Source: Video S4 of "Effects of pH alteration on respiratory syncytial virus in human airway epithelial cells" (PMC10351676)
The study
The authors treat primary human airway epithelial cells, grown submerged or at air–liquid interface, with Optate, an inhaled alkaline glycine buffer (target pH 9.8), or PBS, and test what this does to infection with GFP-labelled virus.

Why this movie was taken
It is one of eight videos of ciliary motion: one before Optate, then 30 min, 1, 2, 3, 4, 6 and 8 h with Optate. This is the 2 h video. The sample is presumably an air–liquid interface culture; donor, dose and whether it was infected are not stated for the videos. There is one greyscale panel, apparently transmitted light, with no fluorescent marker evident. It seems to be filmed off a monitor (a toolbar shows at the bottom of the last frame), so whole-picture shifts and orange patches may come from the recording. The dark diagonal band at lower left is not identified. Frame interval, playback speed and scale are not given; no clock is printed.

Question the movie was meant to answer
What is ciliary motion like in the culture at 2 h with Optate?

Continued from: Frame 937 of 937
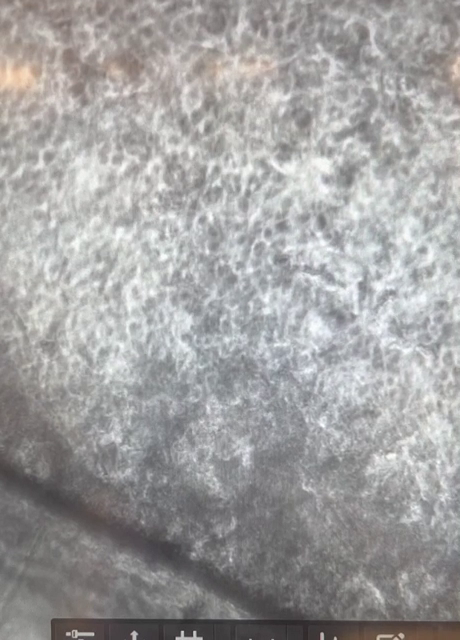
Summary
The airway epithelium stays a packed sheet from frame 1 to 937, with no wide breach or mass shedding. In such epithelia, multiciliated cells use dynein to bend cilia, at about 8 beats a second in one bronchial air–liquid culture study (PMC11354224), moving liquid and mucus and so clearing trapped virus. Raising pH from 7 to 8 speeds isolated mouse tracheal cilia (PMC11312401), whereas extreme pH can injure cells.

Two kinds of movement show here. First, a patch two to three cells wide near the middle of the sheet flickers rapidly at a fixed place in the tissue, from frames 11–93 to the last stretch. Several weaker patches flicker with other rhythms. Second, a surface layer slides slowly over the stationary cells, roughly one cell width in 60–100 frames. A round body rides on it, advancing about four cell widths in frames 147–481 and four more in 481–677. It then slows and curves. A second body follows along the same lane in frames 841–883, and a third in 883–935. The sudden step near frame 409 follows a hang in the recording. Real elapsed time is unknown.

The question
At two hours with Optate, some cilia are beating, but only in scattered small groups in this field. The strong patch repeats about once every four frames if the slowest rhythm that fits is the true one; that would be 7–8 beats a second only if the file runs at 30 frames a second, which is not stated. Stroke shape and coordination are not resolved, and quiet areas may hide cilia that are out of focus. The sliding layer is consistent with ciliary transport, but passive flow could also cause it. The video before Optate and the 3 h video also contain small flickering patches, and the 1 h video only faint ones. These are probably different fields, so they do not show whether Optate changed the beat. That needs the same field, a known frame rate and a PBS control.

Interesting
1. One cell group flickers far more strongly than any other throughout, and weaker patches differ in rhythm. Separate rhythms suggest independent ciliated cells and rule against monitor flicker. I am fairly sure that this is beating; its strength may reflect good focus or more ciliated cells. High-speed imaging with a cilia stain would tell.

2. Three loose bodies follow one curved lane toward the strong patch, while a folded oval nearby barely moves (frames 147–935). Cilia may draw surface liquid along this lane, as in the swirling mucus of other bronchial cultures (PMC5799192), with the oval anchored by mucus. I am sure of the motion, unsure of its cause. Tracking beads with and without a reversible dynein inhibitor would separate ciliary from passive flow.

3. The early cleft and later hollow fade without neighbouring cells rearranging (by frames 93 and 371). They were probably folds or mucus, not wounds. My confidence is moderate. Junction staining, transepithelial resistance and dye permeability would test the barrier.

